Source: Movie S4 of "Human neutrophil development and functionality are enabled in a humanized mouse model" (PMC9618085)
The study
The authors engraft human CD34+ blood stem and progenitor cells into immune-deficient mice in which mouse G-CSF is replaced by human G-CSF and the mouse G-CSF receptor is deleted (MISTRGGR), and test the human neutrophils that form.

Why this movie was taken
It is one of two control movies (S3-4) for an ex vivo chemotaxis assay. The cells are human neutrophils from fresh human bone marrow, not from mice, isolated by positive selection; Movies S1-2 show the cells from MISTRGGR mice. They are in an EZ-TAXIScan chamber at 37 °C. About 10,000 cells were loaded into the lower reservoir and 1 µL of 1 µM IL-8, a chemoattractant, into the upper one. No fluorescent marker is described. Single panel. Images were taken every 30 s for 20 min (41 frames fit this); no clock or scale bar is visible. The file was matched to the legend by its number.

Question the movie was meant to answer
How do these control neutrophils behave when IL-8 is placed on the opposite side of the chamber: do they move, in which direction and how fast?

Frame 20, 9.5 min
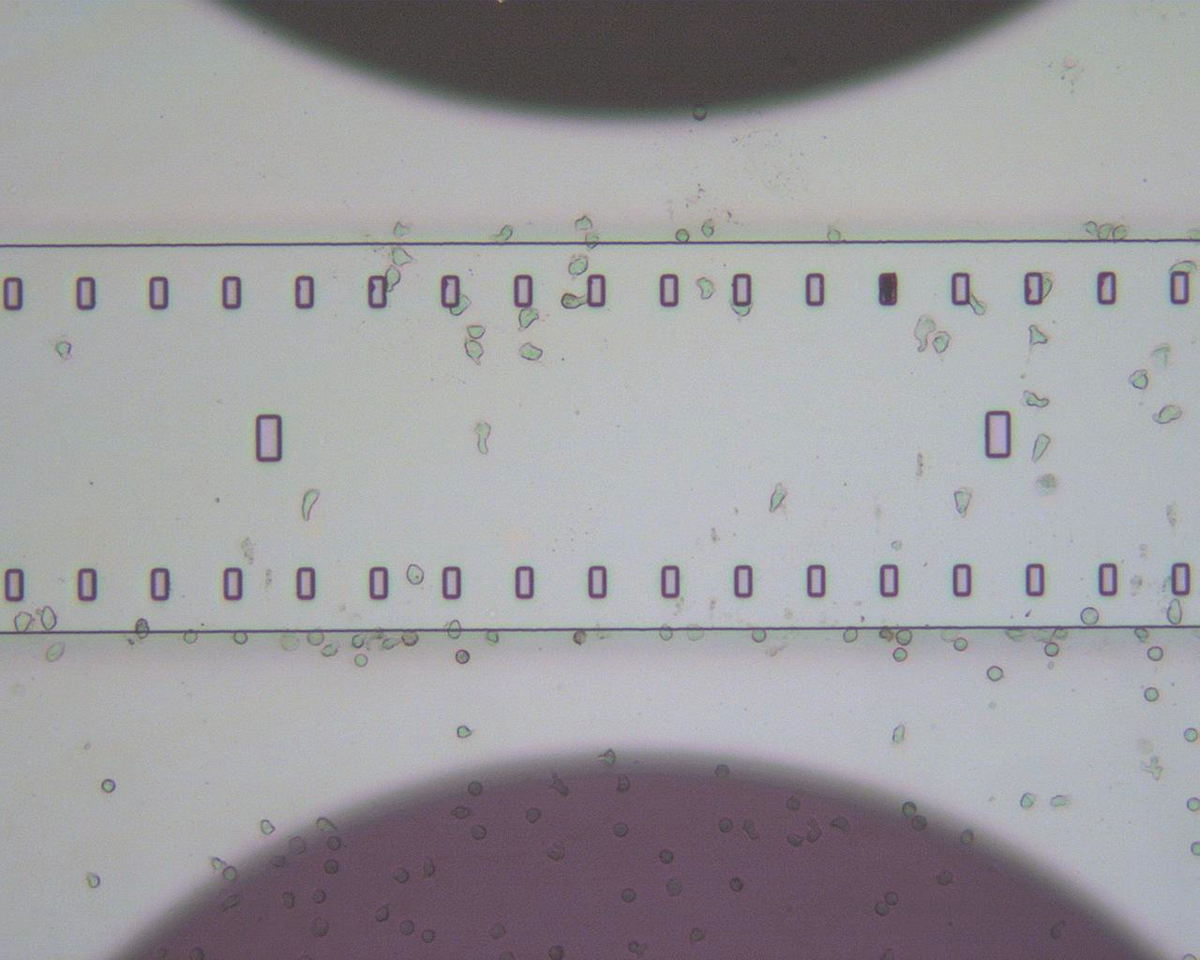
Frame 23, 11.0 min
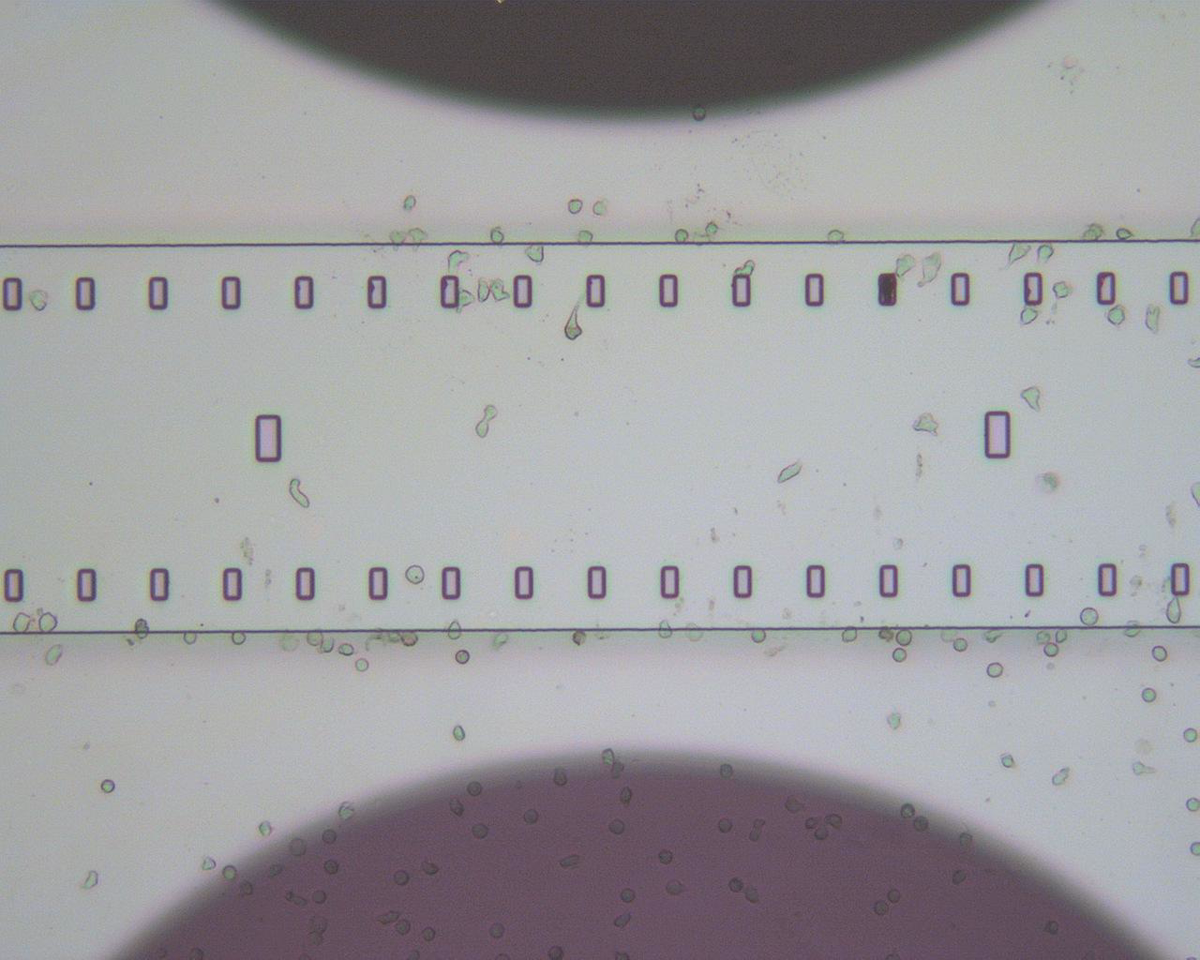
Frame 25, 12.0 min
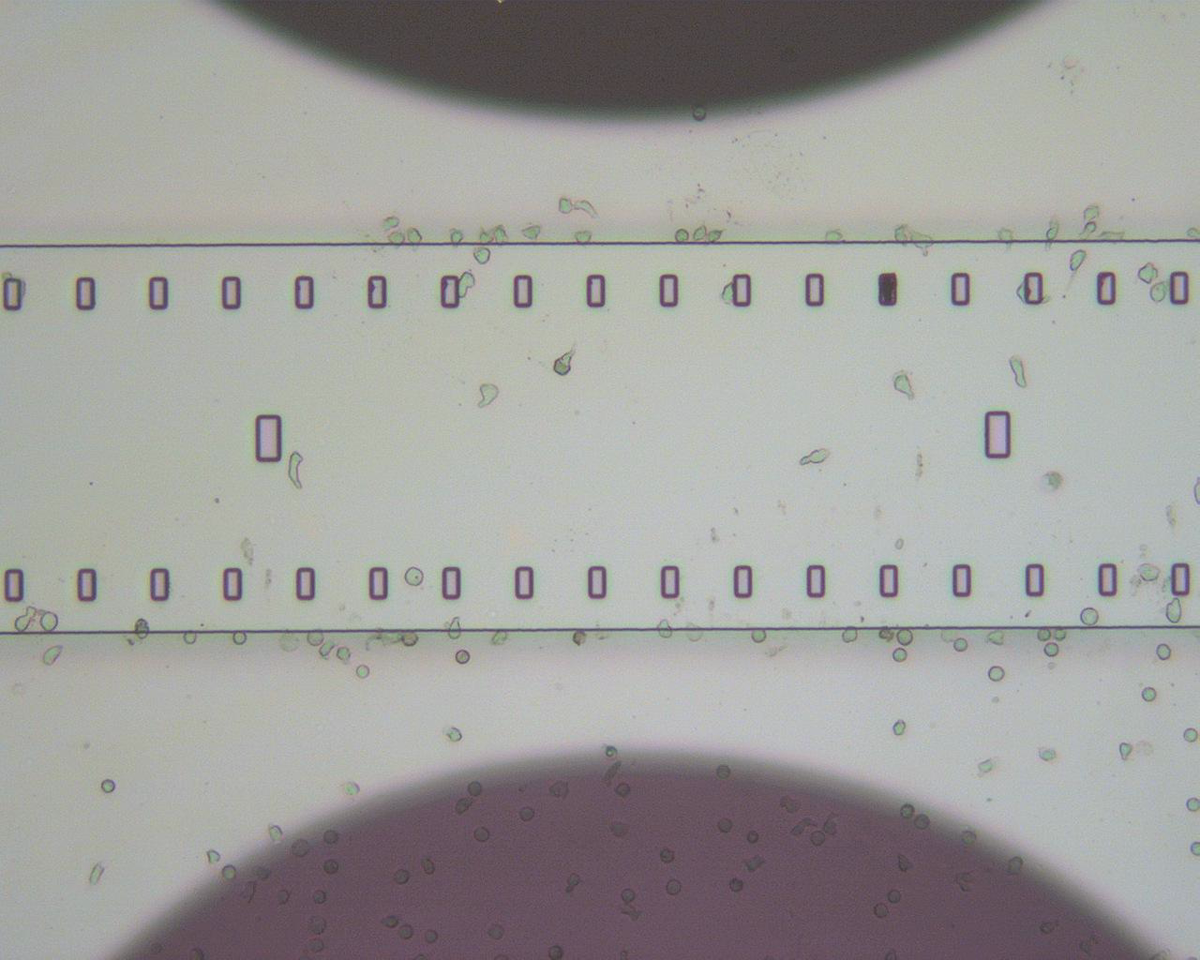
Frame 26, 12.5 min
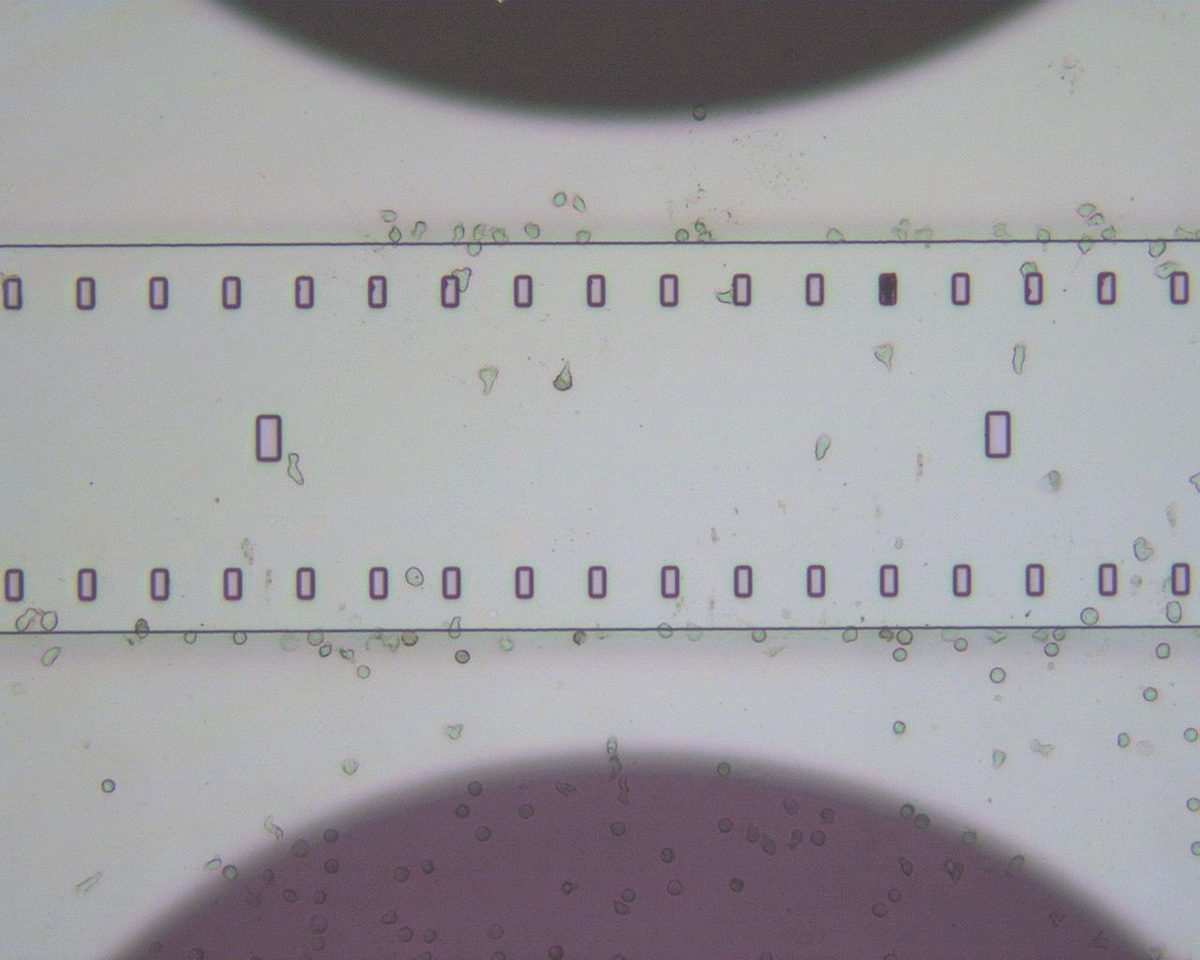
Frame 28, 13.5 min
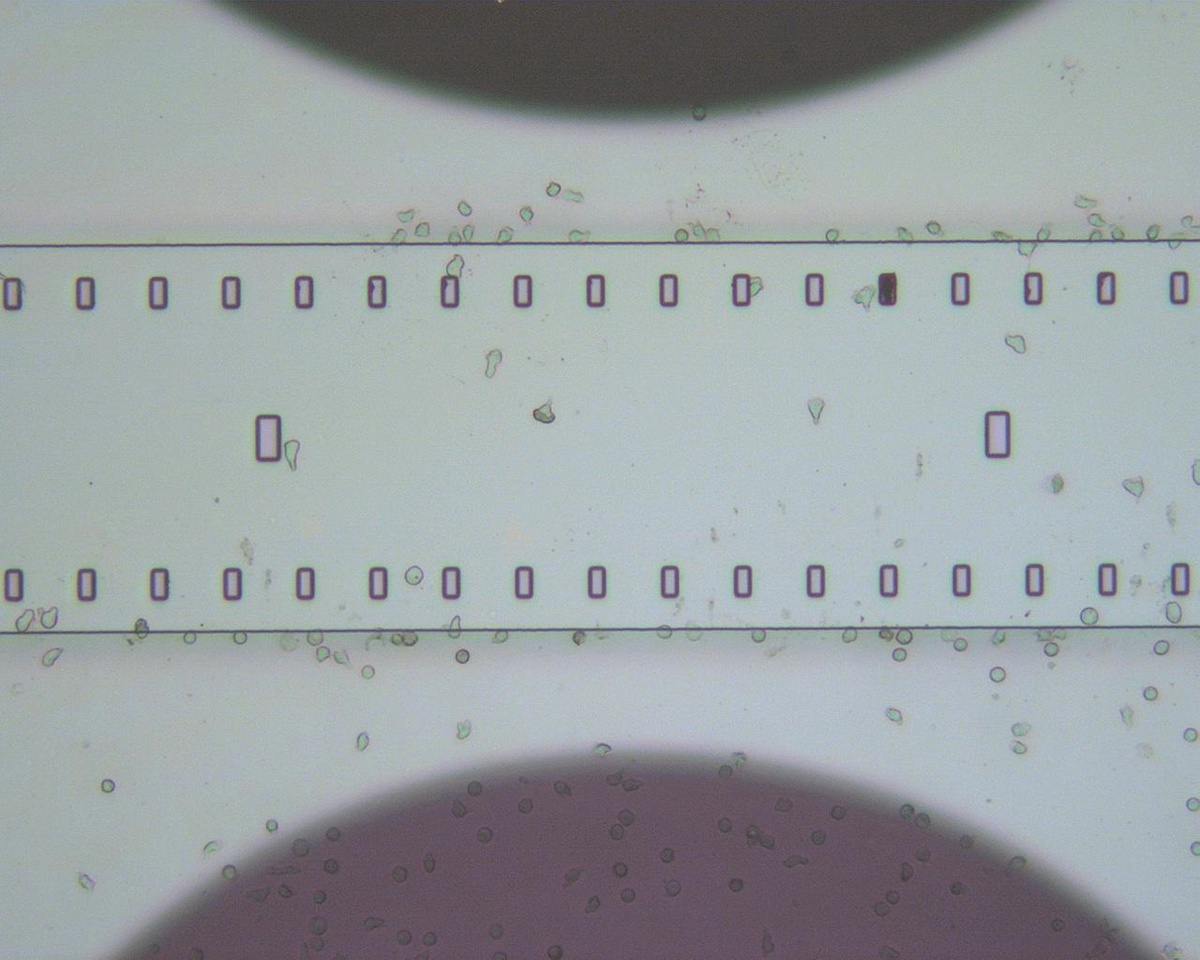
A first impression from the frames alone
Cells leaving the starting well drift slowly toward IL-8 over minutes, although each short interval looks random. Seen: at least three irregular cells, matched between nearly every frame, wander sideways and sometimes backward, yet over 5 to 8 min gain roughly 45 to 95 µm toward IL-8. That is about 8 to 13 µm/min if the terrace is 260 µm wide, well below most terrace climbers. Several round neighbours do not share this motion, so bulk flow is a poor explanation. The notes judged guidance here unproven from single intervals. Inference: a shallow IL-8 or neighbour-derived gradient may bias a mostly random walk in the deeper space. The main alternative is dispersal from a crowded rim, since cells leaving the well have mainly one way to go.

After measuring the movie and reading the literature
Neutrophils edge toward IL-8 before reaching the channel
In one movie, 8 of 9 tracked human bone-marrow neutrophils crawling between the loading well and the narrow channel ended nearer the side holding the attractant IL-8, with a zigzag bias that simple spreading from the well explains poorly, although no IL-8-free run exists to prove the cause.

What cannot be settled comes first: no movie lacks IL-8 and no tracer shows the gradient, so the cause of the motion is untested.

Neutrophils here start in a lower well, cross a deeper landing, then climb a shallow terrace toward IL-8. The paper scores directed migration, and its traces look like terrace climbs. The question is whether cells on the landing are already guided.

In Movie S4, irregular cells on the right-hand landing zigzag yet gain ground toward IL-8, mostly at 4-10 µm/min. Choosing cells by speed alone, 8 of 9 ended nearer IL-8. Round neighbours stayed put, so neither flow nor stage drift carries them. Two cells changed shape for 20 minutes and went nowhere.

One part of the claim is wrong. Short intervals are not random: 72% of 30-second steps away from the rim already point toward IL-8, while left and right are balanced.

Dispersal from the rim is the serious rival. Simulated unguided cells, released at the same rim and filtered the same way, also end nearer IL-8 in 71-75% of tracks. Counting cells therefore proves little. Step bias away from the rim is the better test. It is 0.53 in S4, which the simulation reaches in at most 1.3% of runs, and 0.47 beyond 60 µm from the rim, against 0.64 for terrace climbers.

The other human-marrow control, S3, repeats it more weakly: 11 of 11 cells end nearer, but the bias of 0.40 is reached in up to 6.3% of simulated runs and declines away from the rim. In S1, from humanized mice, 5 of 12 end nearer and there is no bias away from the rim. S2 has no landing movers and is one sequence shown twice.

The best reading is ordinary chemotaxis up a weak gradient spilling out of the terrace, about 65% likely. IL-8 as the cue is inference. LTB4 from neighbours, known to widen recruitment, remains possible.

I found no description of landing cells in the source passages and figures or in seven searches. Directed movement of human neutrophils to IL-8 in this device is established, so this is a new setting for known behaviour. The more interesting lead, a difference between donor-marrow and mouse-grown cells on the landing (17 cells against 8, p=0.006), rests on two movies against one with unequal crowding. It needs density-matched repeats and an IL-8-free run.

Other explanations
1. Dispersal from the crowded rim with persistence (about 20%). For: null cells end nearer in 71-75%; S3 bias declines from the rim. Against: bias away from the rim exceeds the null in S4 (P 0-0.013) and, less firmly, in S3 (P 0-0.063). The null uses one speed and one persistence per run.
2. Neighbour-derived gradient such as LTB4, alone (about 12%). Mildly against: S1 has a crowded edge and no drift; S4 drift is no weaker after 10 min, when the terrace is emptying (index 0.54 vs 0.39, overlapping intervals). Not separable without inhibitors.
3. Bulk flow or stage drift (under 2%). Immobile cells average -0.05 (S4, n=11), -0.05 (S3, n=24), +0.02 (S1, n=49) and +0.04 µm/min (S2, n=37).
4. Selection of advancing cells (about 3%). The filter ignores direction; all five S4 thresholds (5-14 µm) give upward bias.
5. A repellent or other cue from the loading well: no data.

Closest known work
Nearest: PMC9630475 (opened): human neutrophils directed to fMLF, C5a and IL-8 in EZ-TAXIScan, buffer control for fMLF. Same: cells, device, IL-8. Differs: the passages read do not treat the landing.
PMC5374612 (opened): TAXIScan geometry; describes the stable gradient inside the 260 µm channel only.
PMC3115979 (opened): mouse marrow neutrophils in EZ-Taxiscan, gradient in the narrow gap.
PMC8262914 (opened): LTB4 relay widens neutrophil recruitment range, the neighbour rival; landing not treated in passages read.
PMC5507070, PMC3897492 (abstracts in search results only): neutrophils in reservoir-array or opposing gradients.
Left as new: only the measured bias of human-marrow neutrophils outside the channel.

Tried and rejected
An area-based detector missed many landing cells and was replaced. Defining movers by track extent mixed in cells that change shape without travelling and diluted S4 drift to +1.7 µm/min [0.3, 3.8]. Net-direction counts were dropped as proof after the filtered null also gave 71-75%. Radial versus upward components were nearly equal, so geometry does not decide. S1 near the rim: outward bias with the extent filter (+0.92 µm/min) but not with the stricter filter (index 0.09 [-0.19, 0.37]), so no firm rim effect there. Far landing: weak advance in S4 (0.25, 9 fragments) and S3 (0.26, 5), indistinguishable from spreading off the edge. Bulk flow and stage drift rejected.

